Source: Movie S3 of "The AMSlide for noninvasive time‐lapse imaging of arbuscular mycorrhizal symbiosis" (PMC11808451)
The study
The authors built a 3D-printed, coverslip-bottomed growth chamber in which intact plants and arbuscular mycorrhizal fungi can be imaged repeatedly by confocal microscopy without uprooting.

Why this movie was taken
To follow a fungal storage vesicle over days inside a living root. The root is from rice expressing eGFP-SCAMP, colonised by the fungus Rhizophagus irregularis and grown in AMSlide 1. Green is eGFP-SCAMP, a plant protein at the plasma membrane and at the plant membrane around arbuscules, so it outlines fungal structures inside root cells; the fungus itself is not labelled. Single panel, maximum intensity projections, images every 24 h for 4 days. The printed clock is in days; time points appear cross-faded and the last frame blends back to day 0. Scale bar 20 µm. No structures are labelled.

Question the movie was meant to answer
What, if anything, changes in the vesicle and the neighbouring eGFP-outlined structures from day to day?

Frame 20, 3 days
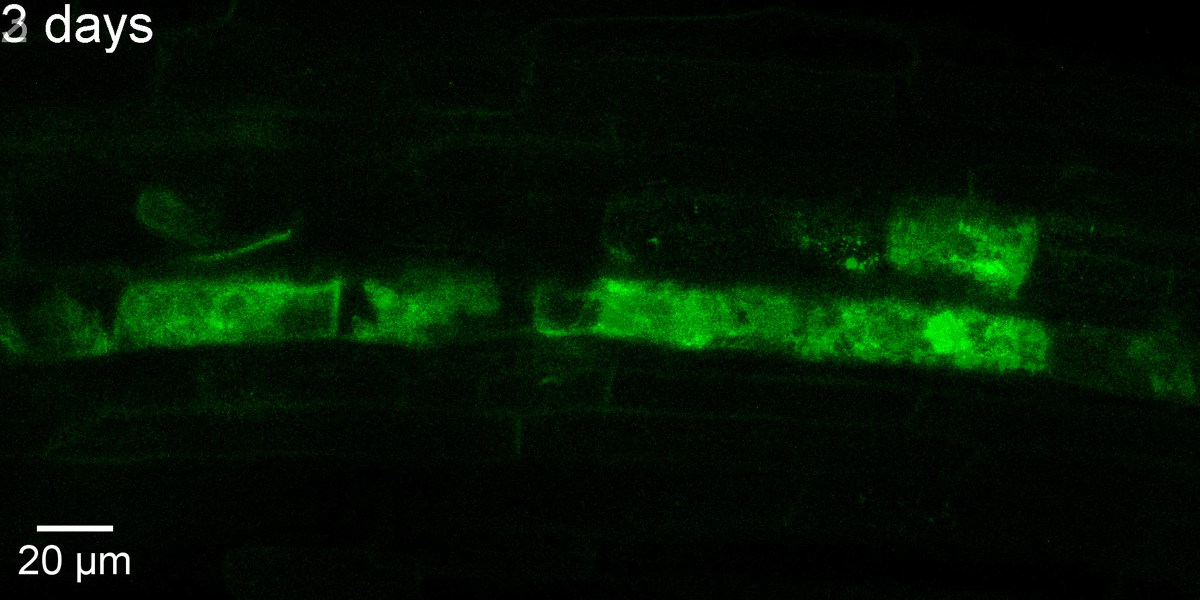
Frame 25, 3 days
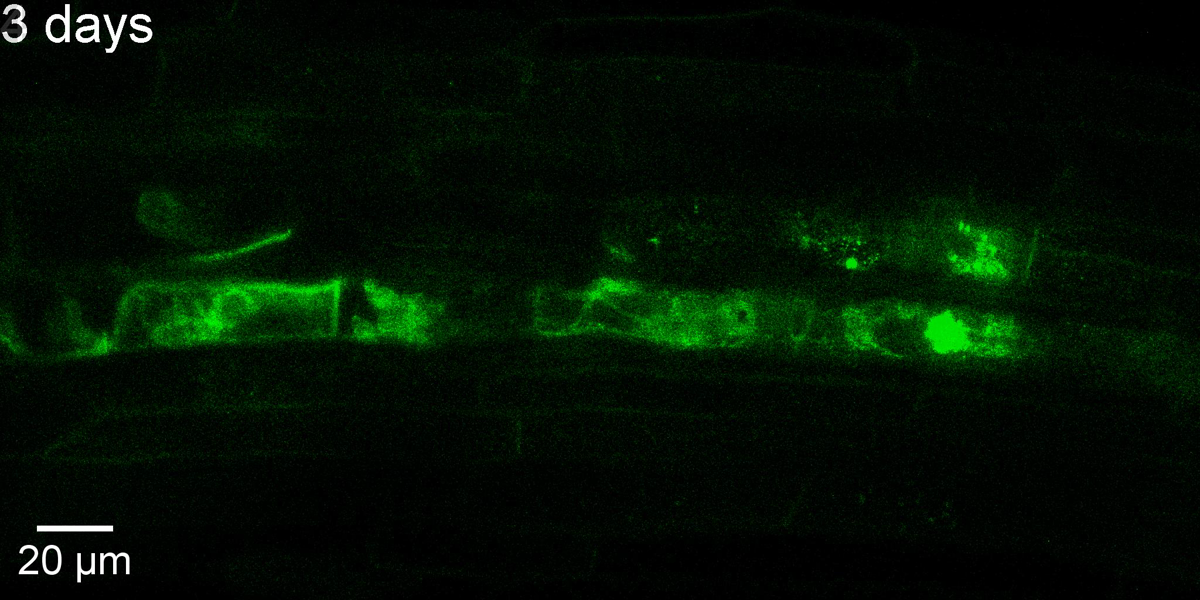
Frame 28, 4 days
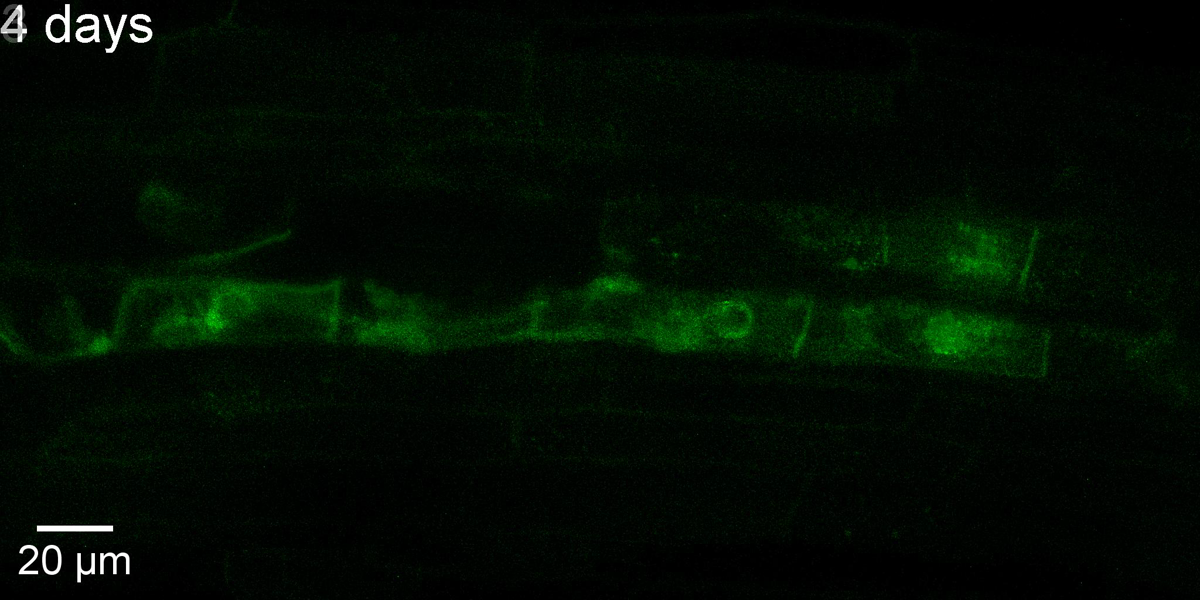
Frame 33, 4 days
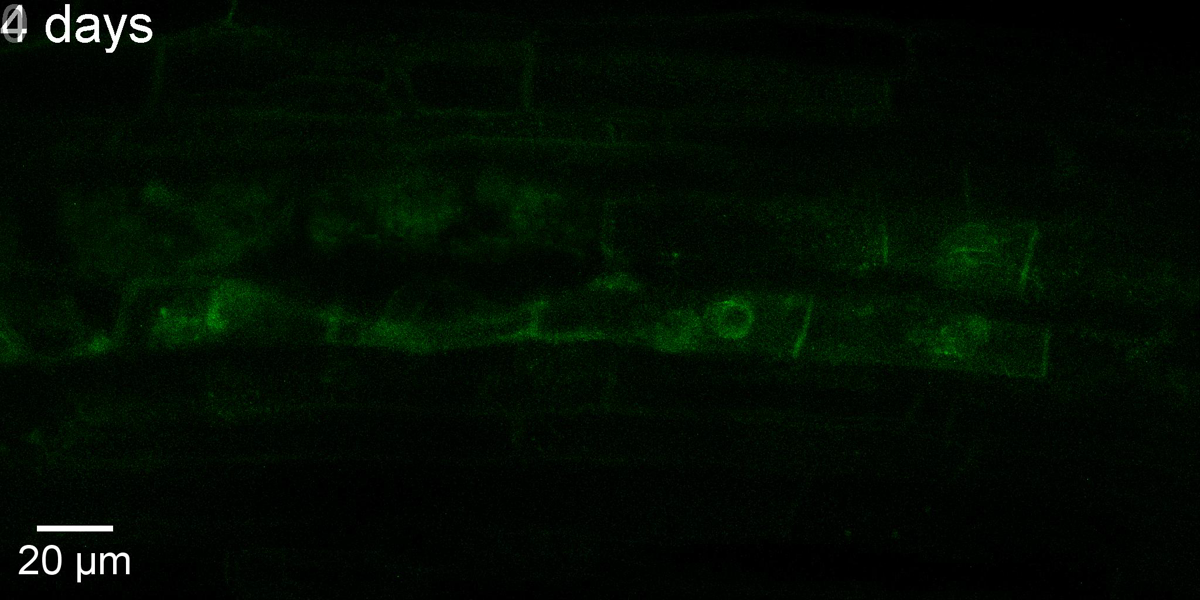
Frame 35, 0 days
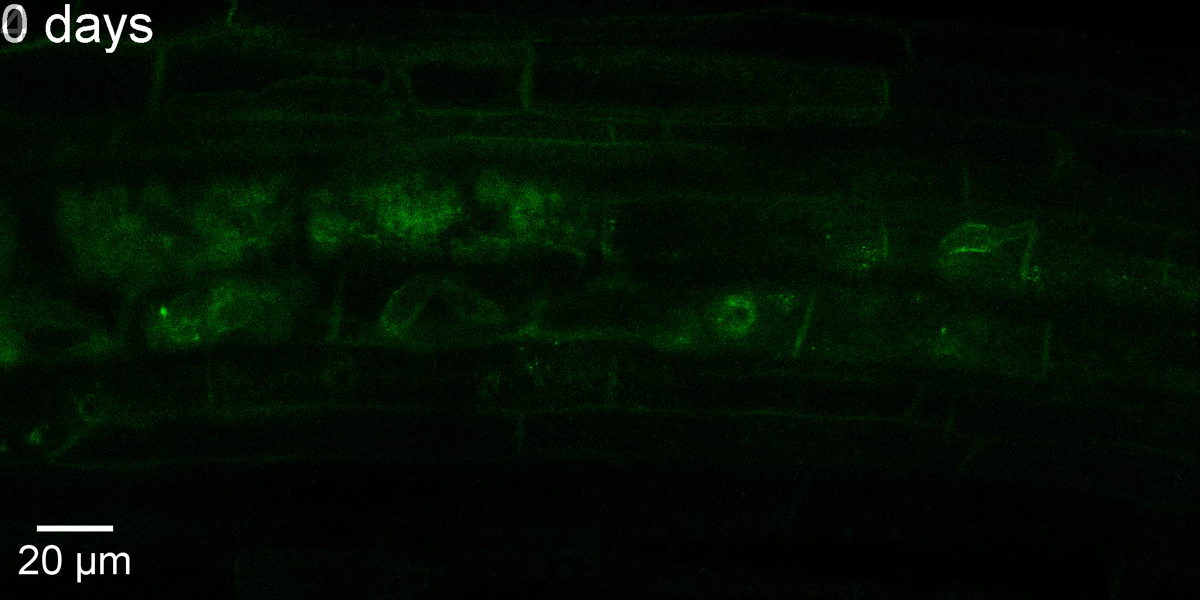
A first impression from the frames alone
Large label-free spindle opens within one imaging interval and squeezes neighbouring cortical cells. Frames: at day 3 this space looks like ordinary unlabelled cortex. At day 4 it holds a smooth, very dark spindle roughly 80-90 µm long, and the adjacent main-file cells are bowed and narrowed, with shortened cross-walls. Established knowledge: R. irregularis forms large lipid-filled vesicles in roots, and rice cortex also forms gas spaces. Inference: displacement of neighbours fits a turgid fungal body better than a gas space. If so, the vesicle enlarges in about a day or less, in a place that held a full arbuscule at day 0. It could instead be a swollen host vacuole, an expanding intercellular gas pocket, or tissue movement.

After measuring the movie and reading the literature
Fungal storage body swells, squeezing root cells
In one living rice root, a dark spindle about 80 by 25 micrometres, very probably the fungal storage vesicle the movie was made to show, becomes visible between two daily images, and the cell file beneath it narrows by roughly a third.

What cannot be tested comes first. The fungus is unlabelled, there is no lipid dye, transmitted light or z-stack, and there is one event in one root. Identity, depth and mechanical cause are therefore inferred.

The dark spindle itself is real. The movie holds five daily images joined by cross-fades and looped. On day 4 a closed body of about 80 x 25 µm lies above the main colonised file. The same detector finds no comparable object there on days 0-3, yet finds dark field margins every day. It is close to blank-field signal and darker than nearby cortex, so the dimness of the day-4 image does not explain it alone.

The file beneath narrows, but less than a first estimate suggested. Between days 3 and 4 the labelled width falls in 4 of 4 columns, from a mean of 19.0 to 13.0 µm, while four columns to the right show no consistent change. These columns mainly sample one cell. The size depends on the edge rule, and a stricter rule also narrows some controls. Some columns were already narrow on day 2 because the arbuscule no longer filled the cell. Shortened cross-walls are visible by eye, but automatic measurement failed its control.

Day 3 is not plain cortex: the lower wall of the left cell already bends upward, in the position it keeps on day 4. Deformation seems to start between days 2 and 3, with most visible expansion later. The dark area extends past the original end wall of the emptied cell, but fades there, and that wall leans on day 4. A body between files is favoured over one inside the cell, without being settled.

The authors title Movie S3 'growth of fungal storage vesicle', cite it for vesicle development, and mark a similar unlabelled lens as a vesicle in Fig. 2A. A vesicle is about 85% likely. Gas space, swollen host cell and altered imaging depth remain as small possibilities.

The main event is thus what the movie was made to show. Figures 2, 3 and 5 and the legends read give no vesicle size, time course or effect on neighbours; supplementary figure images could not be viewed. Passages opened in five other papers treat vesicles by counts, static sections or review. Five other movies show no growing vesicle. What is left as new is a rough measurement of one case. Hourly imaging with a fungal label would test rate, place and pressure.

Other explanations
1. Gas space, about 5%. For: unlabelled, and rice cortex forms gas spaces (established knowledge). Against: a smooth arc of displaced neighbours is not expected from cell collapse, and the caption names a vesicle. Not tested.

2. Swollen host cell or vacuole, about 5%. For: it mostly overlies the emptied cell, and the displaced corner fits a cell swelling as well as a fungal body. Against: the signal is far below that of the next cells in the file, and the caption.

3. Depth, focus or brightness artefact, about 5%. For: day 4 is the dimmest image (frame mean 10.8 against 19.1 on day 3), and a different stack depth could make the appearance look sudden. Against: fixed walls still visible, changed wall shape, survival of a relative threshold. The stacks are needed to exclude it.

4. The main-file cell shrinks by itself after its arbuscule collapses; low, within the remainder. For: labelled width was already reduced at some columns on day 2. Against: the left wall bends the opposite way a day earlier, and cells to the right that also lose their arbuscules do not narrow under the 20% rule.

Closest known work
PMC11808451 (source, opened) is nearest: same event, named as vesicle growth. What remains beyond it is only the measurement: body size, about a one-third narrowing beside it, and a wall bend one day earlier, in one case.

PMC13282384 (opened by keyword): live imaging of arbuscules in rice; the vesicle passages returned are counts.

PMC6224560 (opened by keyword): rice ARK1 needed for vesicle formation; counts; says the processes behind vesicles have received little attention.

PMC13237562 (opened by keyword): vesicles in rice root sections are transcriptionally active; static.

PMC5352753 (opened by keyword): F. mosseae storage organs in dead roots over 14 days.

PMC12712441 (opened by keyword): review picturing R. irregularis vesicles in roots; no growth timing in the passages returned.

Eight searches found nothing closer in open text; older subscription literature was not reachable.

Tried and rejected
An earlier estimate that the neighbours halve in width was too strong; three edge rules with control columns gave about 31% from day 3 and 40% from day 1 at the 20% rule, and unstable results at 50%. Automatic cross-wall length failed its control. The 2.6 µm end-wall shift on day 3 was dropped as confounded by the bright bent wall. First-pass widths of 38 µm were window limits. Whole-image dimming as the sole cause was rejected by the relative threshold. Other movies: a 12 h collapse series, a minutes-scale series, two daily series without a visible vesicle, and mitosis.

